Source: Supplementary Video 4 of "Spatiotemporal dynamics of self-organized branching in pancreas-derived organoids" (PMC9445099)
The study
The authors embed single primary mouse pancreatic ductal adenocarcinoma (PDAC) cells in floating collagen I gels, let them grow into multicellular organoids over about 13 days, and use live confocal imaging at different ages to study how the organoids develop their shape. The cells come from genetically engineered mice, mainly Ptf1a-Cre; Kras-G12D; the movie legend says only PDAC.

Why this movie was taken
It is one of a series of time-lapses of organoids at successive ages, here days 11 to 13 of culture, with no drug treatment mentioned. Left: cell nuclei labelled with the live DNA dye SiRDNA (white). Right: the same field in bright field. Both channels are maximum projections of confocal stacks. One image every 25 min, 96 frames, with a printed clock (hh:mm:ss) running from 00:00:00 to 39:35:00. Scale bar 100 µm.

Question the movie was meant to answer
At this age, how do the organoid's branches and tips change in shape, length and width over time, if at all, and how do the cells and the organoid as a whole move?

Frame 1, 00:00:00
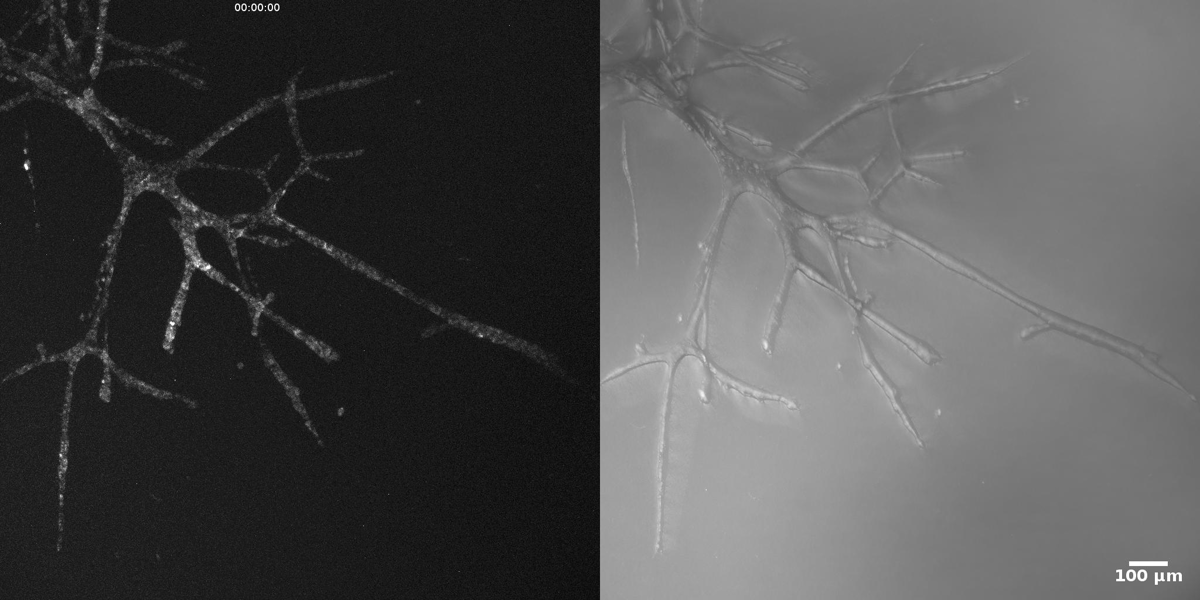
This is probably one clonal organoid: a single PDAC cell has proliferated and invaded floating collagen I for about 11 days, building a tree of multicellular branches. SiRDNA marks the nuclei, and bright field shows the outlines of the branches. In such gels, cells at the tips generally pull on collagen fibres, align them and advance along them, while division and migration behind supply cells to the branch. Whether these branches still elongate at this age, or instead widen and remodel, is what the next 40 hours test, along with how cells move inside them.

The organoid is already highly ramified. Thick trunks converge on the older region at the upper left, and long, mostly straight branches radiate into unoccupied gel, one running several hundred micrometres. Nuclei pack the branches along their length, so these are cohesive cords several cells wide rather than files of separated cells. The tips differ: some taper, as invading tips often do, while others in the central cluster are blunt and wide, perhaps an early sign of thickening. Webbed, concave junctions suggest tissue under tension, though one frame cannot show that. The loops could be fused branches or branches overlapping at different depths. No open lumen is evident. A slender separate strand holds a few very bright nuclei, possibly condensed or dying.

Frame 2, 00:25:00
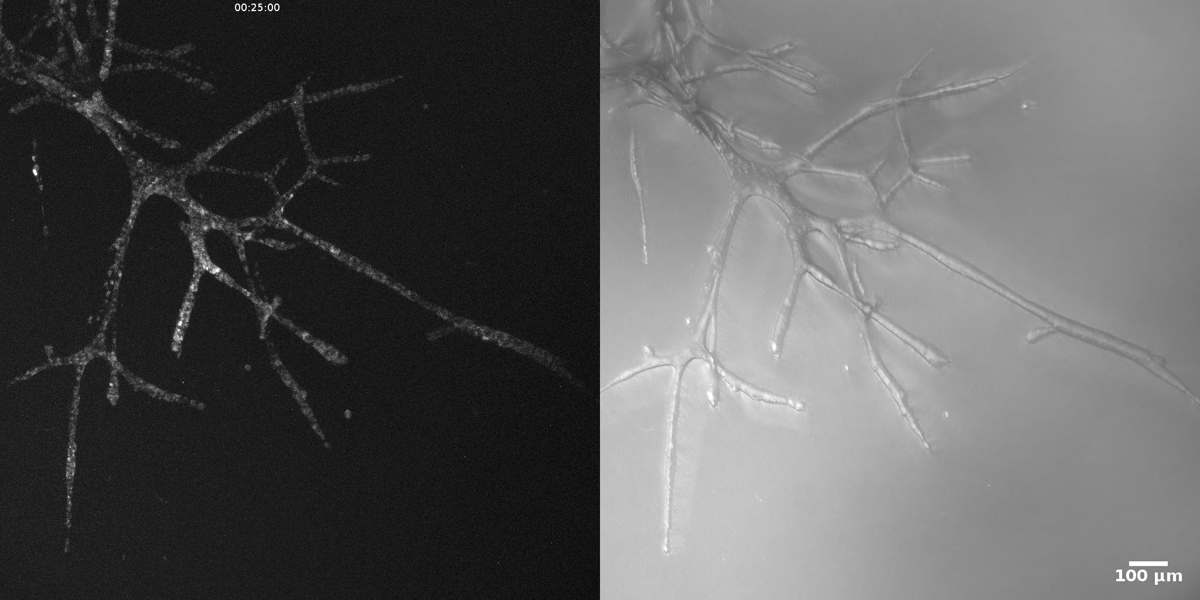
The organoid did not measurably grow or remodel in these 25 minutes; the gel holding it moved. Branches, tips, the separate strand and loose specks in the collagen all moved together by roughly 20 µm, so this is mostly passive drift of the floating gel or stage, not cell migration. Against that shared shift, branch lengths, junction angles and loop outlines stay essentially the same. Any tip advance is too small to distinguish from the drift, which makes tip position relative to neighbouring junctions the safer measure of growth.

The cells inside may still be moving, but SiRDNA nuclei are too crowded to follow individually across one interval. The branches keep their form, and blunt and tapered tips persist side by side. Fine striations in the gel beside some branches are probably collagen fibres, but they do not show whether the cells are pulling on them now.

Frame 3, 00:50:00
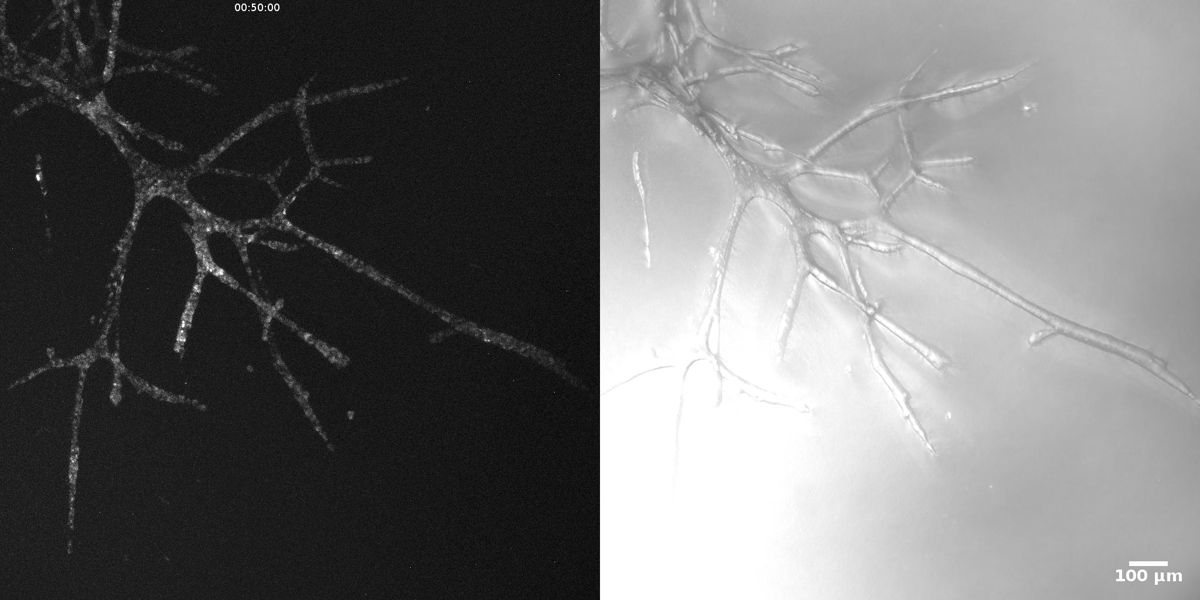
The organoid again held its form: no branch detectably lengthened, widened, retracted or split in these 25 minutes. The lower branches seem to vanish in bright field only because the illumination saturated there; their SiRDNA-labelled nuclei still fill the same cords out to the same tips, so the cells have not died or withdrawn. Branches, the separate strand and loose specks in the collagen shifted together again, by roughly 10 µm, so the gel is probably still settling and carrying the tissue with it.

Relative to their junctions, both blunt and tapered tips stayed where they were. Any invasion is therefore too slow to show over one interval, which does not exclude growth over hours. The cells inside may be exchanging places without altering the outline, but individual nuclei cannot be matched reliably here. The brightest nuclei in the separate strand persist without visible fragmentation, leaving open whether they are dying.

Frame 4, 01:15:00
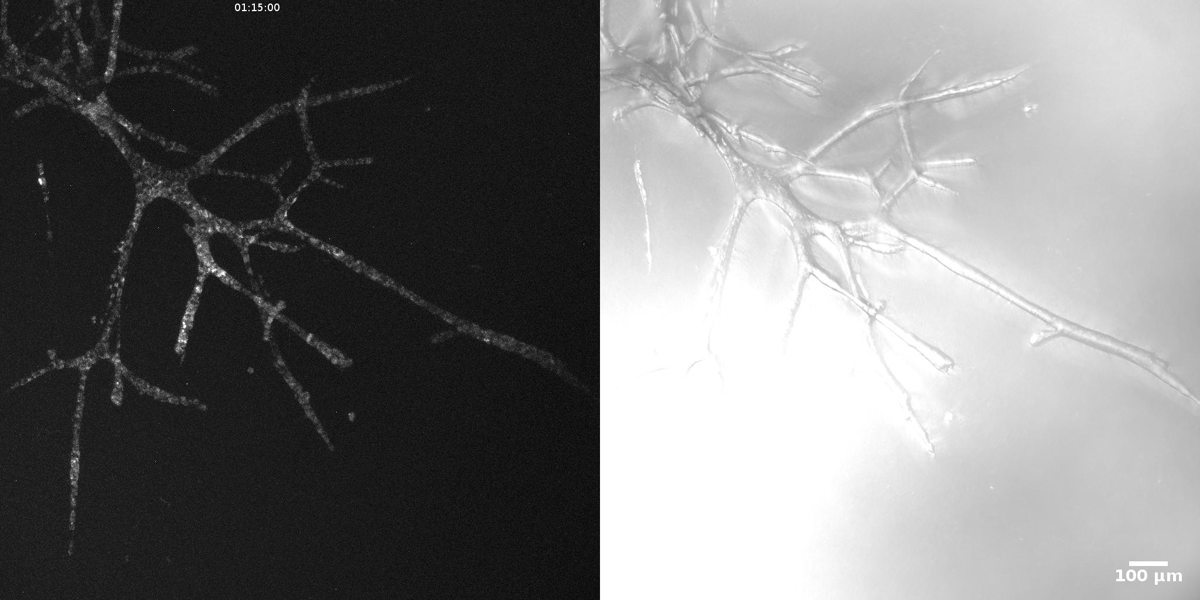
The organoid is still holding its architecture, and the gel carrying it has nearly settled: most branches and loose specks in the collagen shifted together by only about 5 µm or less. With less drift to hide it, the lack of tip advance relative to neighbouring junctions is now more convincing, though growth of a few micrometres per interval would still be missed.

The longest branch shows that one cord can combine both tip shapes. Its thick part ends in a blunt shoulder, and a narrower strand continues beyond it. This could be a few cells leading a wider cord, or two branches lying side by side; the projection cannot separate these. Fine lateral spikes along several branches are probably cell protrusions or attached collagen fibres, which would anchor the cords in the gel.

The separate strand may have moved slightly more than the organoid, by roughly 10 to 15 µm along its length. One step cannot distinguish migration from local gel movement.

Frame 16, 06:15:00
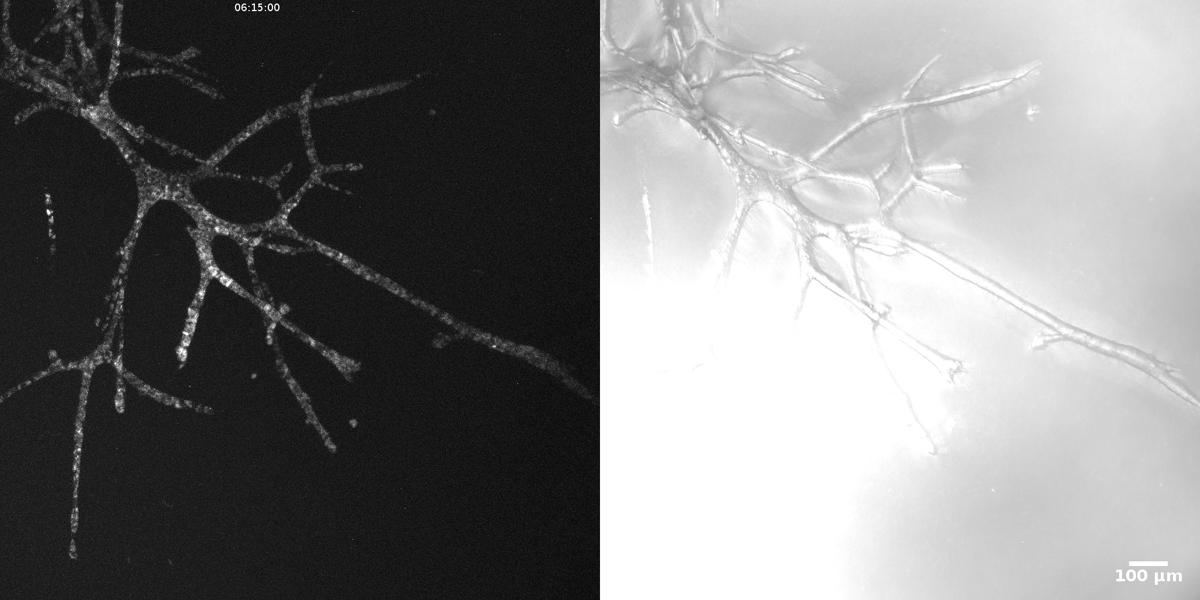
The branches are now remodelling tip by tip: some invade or fill out while others withdraw, and the trunks and junctions keep their layout. On the longest branch, the blunt shoulder did not advance past its side-branch junction; instead SiRDNA-labelled nuclei filled the narrow strand beyond it and that strand thickened. Cells are thus probably entering a track that the first few cells had already opened. The foremost nucleus of the uppermost right-hand tip gained roughly 35 µm and now lies slightly ahead of its cord. A branch from the older core region invaded about 55 µm as a tapered tip and reached, at least in projection, the thick upper trunk. Just below the uppermost tip, a side branch of the right-hand fork pulled back about 30 µm, mostly in the last two hours, probably because its cells lost grip or its tension changed. The blunt central tip became flared and pronged, as if several cells were probing the collagen, with little net advance. In the lowest branch the cells have just bunched up, leaving a gap behind the end group.

The separate strand's rear moved about 70 µm more than the gel drift, and its front moved less, so it shortened as its bright nuclei spread along it. This favours active migration over passive drift and argues against those cells all being dead.

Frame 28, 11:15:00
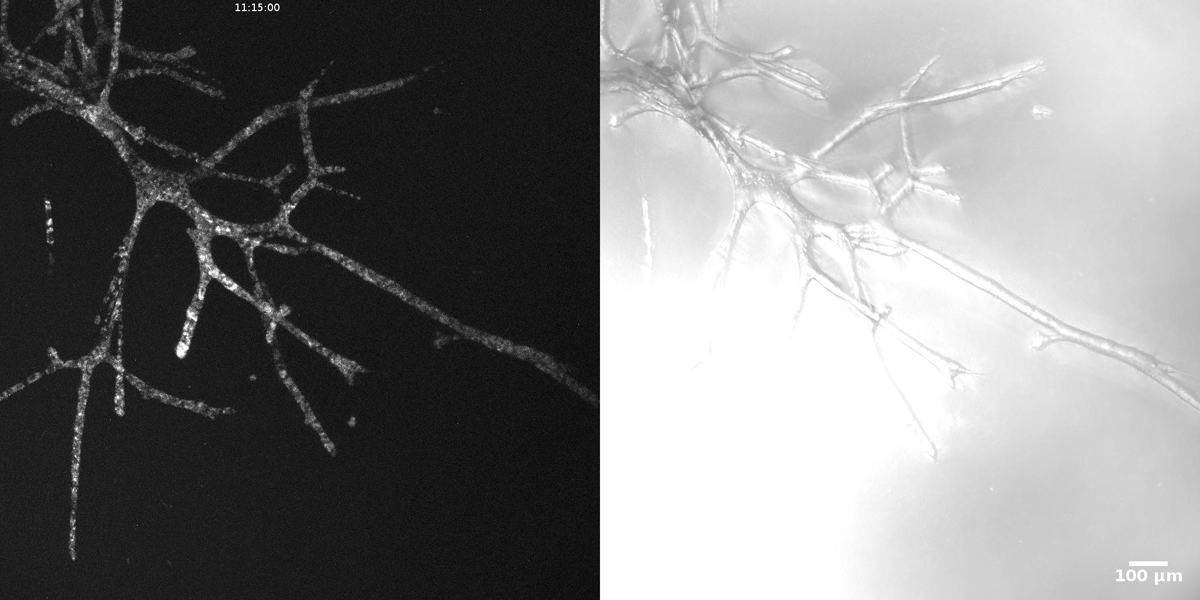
Neighbouring tips now behave differently even where they share a junction, so each branch end seems to be locally controlled, probably by its grip on the collagen and its supply of cells. The curved side branch from the lower-left junction advanced roughly 50 µm, mostly in two spurts, while that junction barely moved. Nuclei now fill its formerly sparse end, consistent with cells moving up behind the leaders, though division could contribute. At the right-hand fork, one prong shortened steadily by about 55 µm while the thin prong beside it gained some 20 µm. The gap behind the end group of the lowest branch closed again within about two hours as cells redistributed along the cord, so a break in the nuclear file need not mean that the leaders have separated.

The brightest central branch lost its pointed tip, shortened by about 25 µm and became rounded. Its leaders probably let go or were drawn back into the cord, an early candidate for the change from invasive to blunt ends. The flared tip is still pronged, without clear sustained growth. The separate strand kept shifting lengthwise by about 15 µm. The trunks and loops are unchanged, so remodelling remains concentrated at branch ends.

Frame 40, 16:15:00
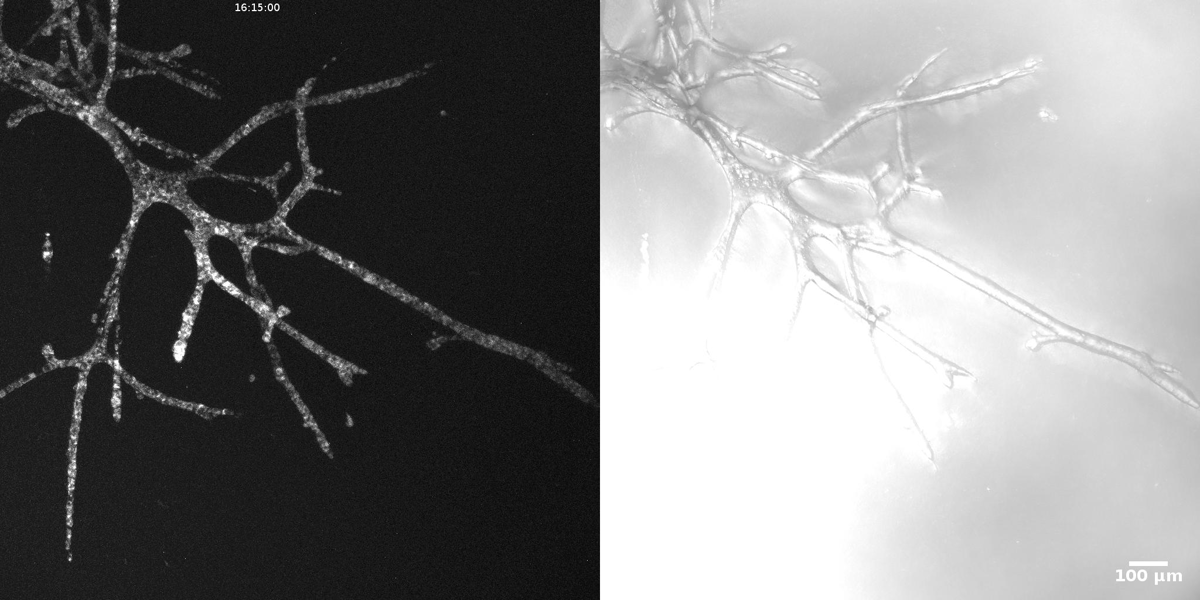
The organoid is reversing some of its local advances, so a gain at one tip does not commit that branch to sustained invasion. At the right-hand fork, the thin prong that had just extended withdrew by roughly 50 µm, and its neighbour kept shortening until little more than a stub remained. Their shared stem stayed in place, which points to lost grip or cells being drawn back rather than gel drift. The curved lower side branch nearly paused after its spurts.

The brightest central branch made little net progress, but its end swelled into a bulb with densely stained nuclei, supporting the earlier sign of rounding. Cells arriving faster than the tip advances could produce this, as could local division.

The separate strand's rear moved about 85 µm while its bright front moved about 45 µm, compacting it into a shorter, thicker cluster. Migration with rear contraction probably explains this. The trunks and loops remain stable.

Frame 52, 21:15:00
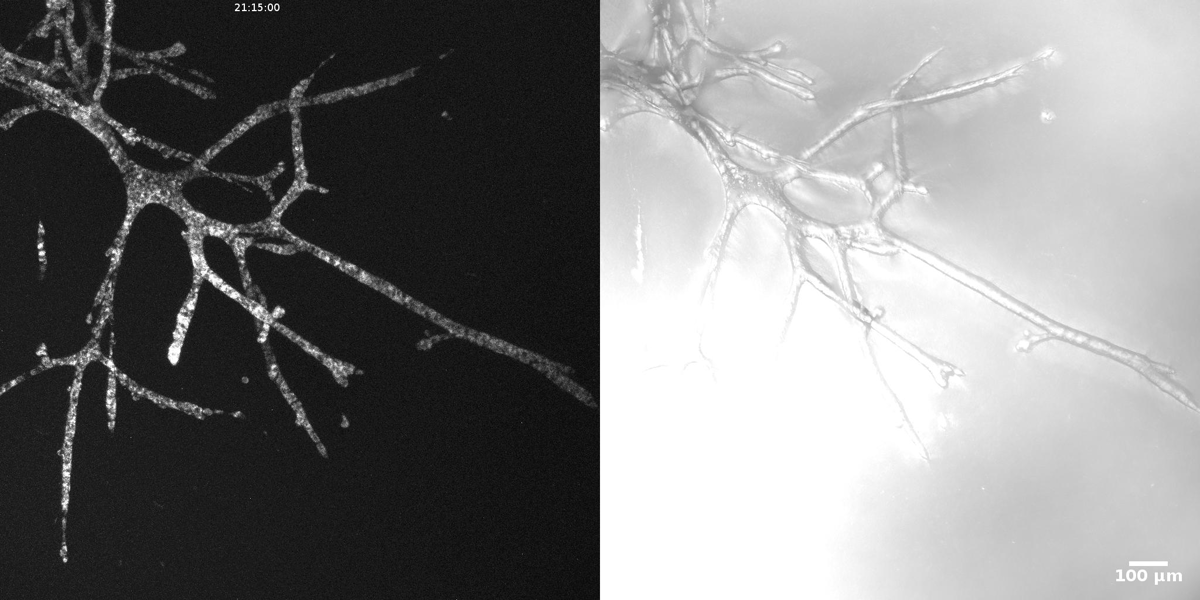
Several tips are invading again, with leader cells drawing ahead of cords that hardly follow. On the uppermost right-hand branch, the foremost nucleus advanced about 60 µm while the packed cord lagged, so the distance between them grew to some 65 µm. In bright field a thin process still spans that gap, so the leader has probably stretched away without detaching. On the curved lower side branch, a nucleus left the end of the cord and moved about 30 µm outward, while the cord itself did not advance. A fainter nucleus lies roughly 90 µm farther along the same curve and is not moving yet; it may be an earlier leader. The short branch beside it gained about 25 µm. The lowest branch thinned near its end without clear net advance. At the right-hand fork, the retracting prong has been fully absorbed into its stem and its thin neighbour has become a short, blunt stump.

The brightest central branch advanced only about 5 µm, and the neck behind its bulb filled out, consistent with cells accumulating there.

The separate strand re-elongated from its compact cluster, spacing its nuclei into a file. Its former rear moved about 25 µm back along the path it had come, while its front crept about 20 µm forward, so this is spreading in both directions rather than a forward stroke. The trunks and loops keep their layout.

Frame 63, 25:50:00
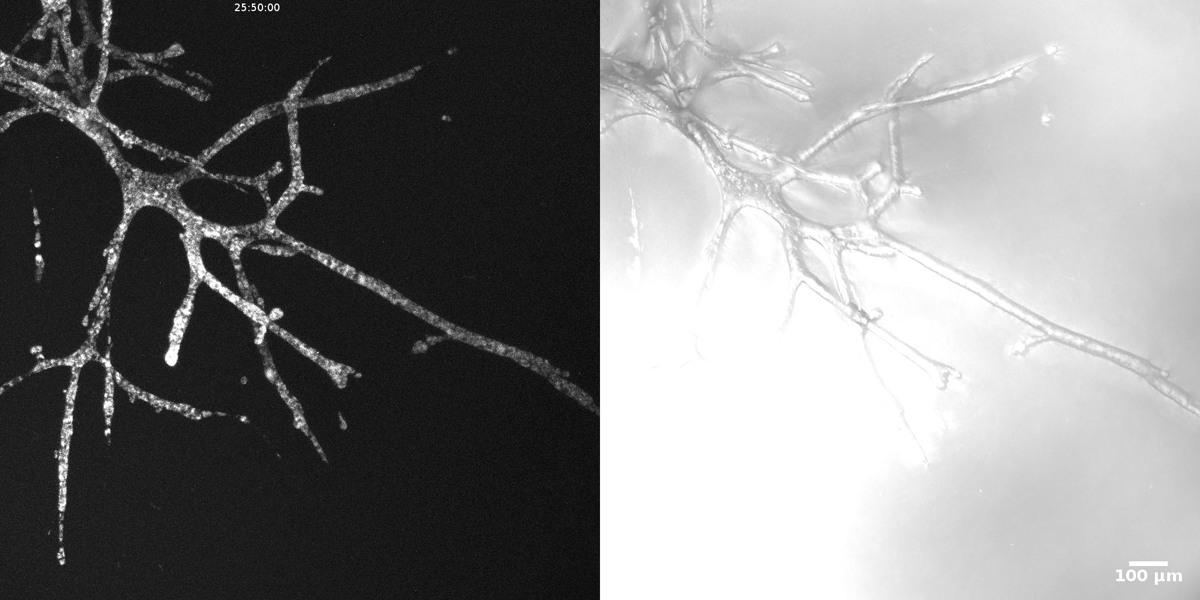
The leaders are running ahead of the cords, and they are not yet drawing thick cords out behind them. The largest step was on the curved lower side branch: its faint outermost nucleus, previously still, moved about 70 µm outward in under four hours, while the brighter leader behind it gained about 25 µm and the packed cord only some 15 µm. On the uppermost right-hand branch the foremost nucleus gained about 35 µm and the cord about 15 µm, so the gap widened further. The short branch beside the curved one gained about 25 µm, with spaced nuclei at its end. The lowest branch instead thinned further behind its foremost nuclei with almost no net gain, probably because cells there are stretched between held leaders and a slow supply from behind.

The brightest central branch stalled and kept its dense bulb, so rounding there is persistent rather than a brief pause. The once-thin end of the longest branch is packed with nuclei as a thick cord right to the edge of view, so it is filled out but its tip cannot be measured here.

The separate strand stretched further, its former rear reaching some 45 µm back along its path as bright nuclei, with a faint process or nucleus beyond. Its front gained about 20 µm. It is still spreading both ways. The trunks and loops are unchanged.

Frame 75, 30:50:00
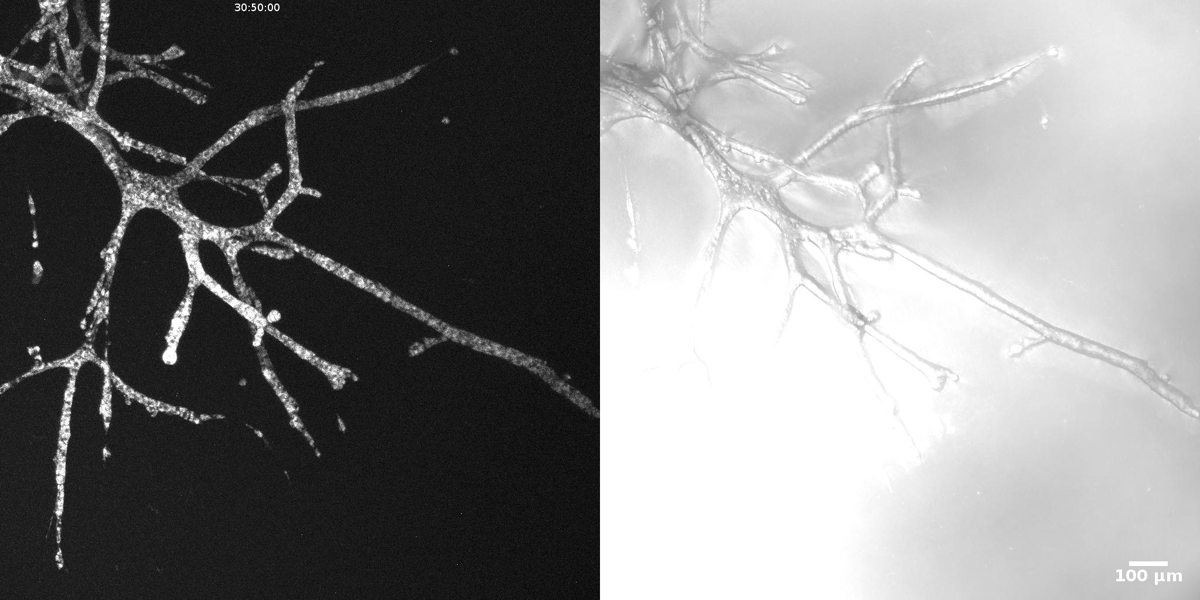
Leader cells are now spreading out ahead of the multicellular cords faster than followers fill in behind them. On the curved lower side branch, the two outlying nuclei moved roughly 50 to 60 µm outward while the packed cord did not advance, leaving a widening stretch with only sparse nuclei. These leaders may be detaching or still joined by thin cell bodies; bright field is saturated there, so it cannot decide. The short branch beside it gained about 30 µm, its tip nucleus drawing away and leaving a gap in the SiRDNA signal.

Elsewhere invasion slowed or reversed. The leader of the uppermost right-hand tip gained only about 15 µm and its cord about 20 µm, so the gap stopped widening. The lowest branch added at most 10–15 µm. The tapered lower central branch first advanced slightly, then began to withdraw, ending about 20 µm shorter. The brightest central branch no longer merely held still: its tip drew back by about 10 µm while it kept its dense, round bulb.

In the separate strand, the nuclei parted into three groups as the former rear moved another 40 µm back along its path and the front stayed nearly still. The main trunks and junctions stayed in place, but nuclei thinned along the slender strand crossing the upper loop, perhaps the start of a break in that connection.

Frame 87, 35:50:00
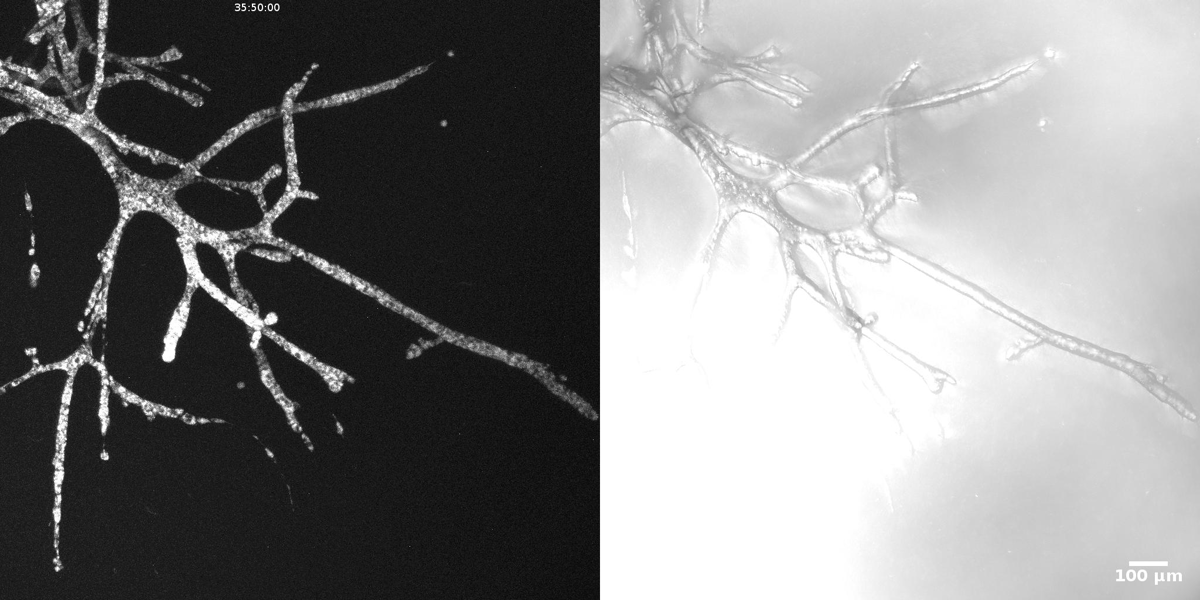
The organoid is mostly consolidating now: cells fill in behind several tips, and other tips withdraw. The brightest central branch drew back by a further 10–15 µm while its neck widened and packed with SiRDNA-labelled nuclei until the bulb merged into a club-shaped end. Shortening and widening together suggest that cells are being packed back into the branch, although division could add to the bulk. The tapered lower central branch withdrew by about 35 µm, with its end nuclei thinning into a file. On the uppermost right-hand branch the leader stood still while its packed cord advanced roughly 25 µm, narrowing the gap to less than 50 µm. In bright field that leader is now a rounded body beyond the cord's tip with no clear connection, so it may have detached.

Invasion persists on the curved lower side branch, where the two sparse leader nuclei moved another 60–70 µm and the cord only some 10 µm. Whether these leaders remain attached is still unclear. The lowest branch gained at most 10 µm.

The longest branch's rounded, thick end is just in view, with no clear growth. The slender strand in the upper loop persists, so the suspected break has not developed. The separate strand stays stretched, its rear group creeping another 15 µm or so back along its path.

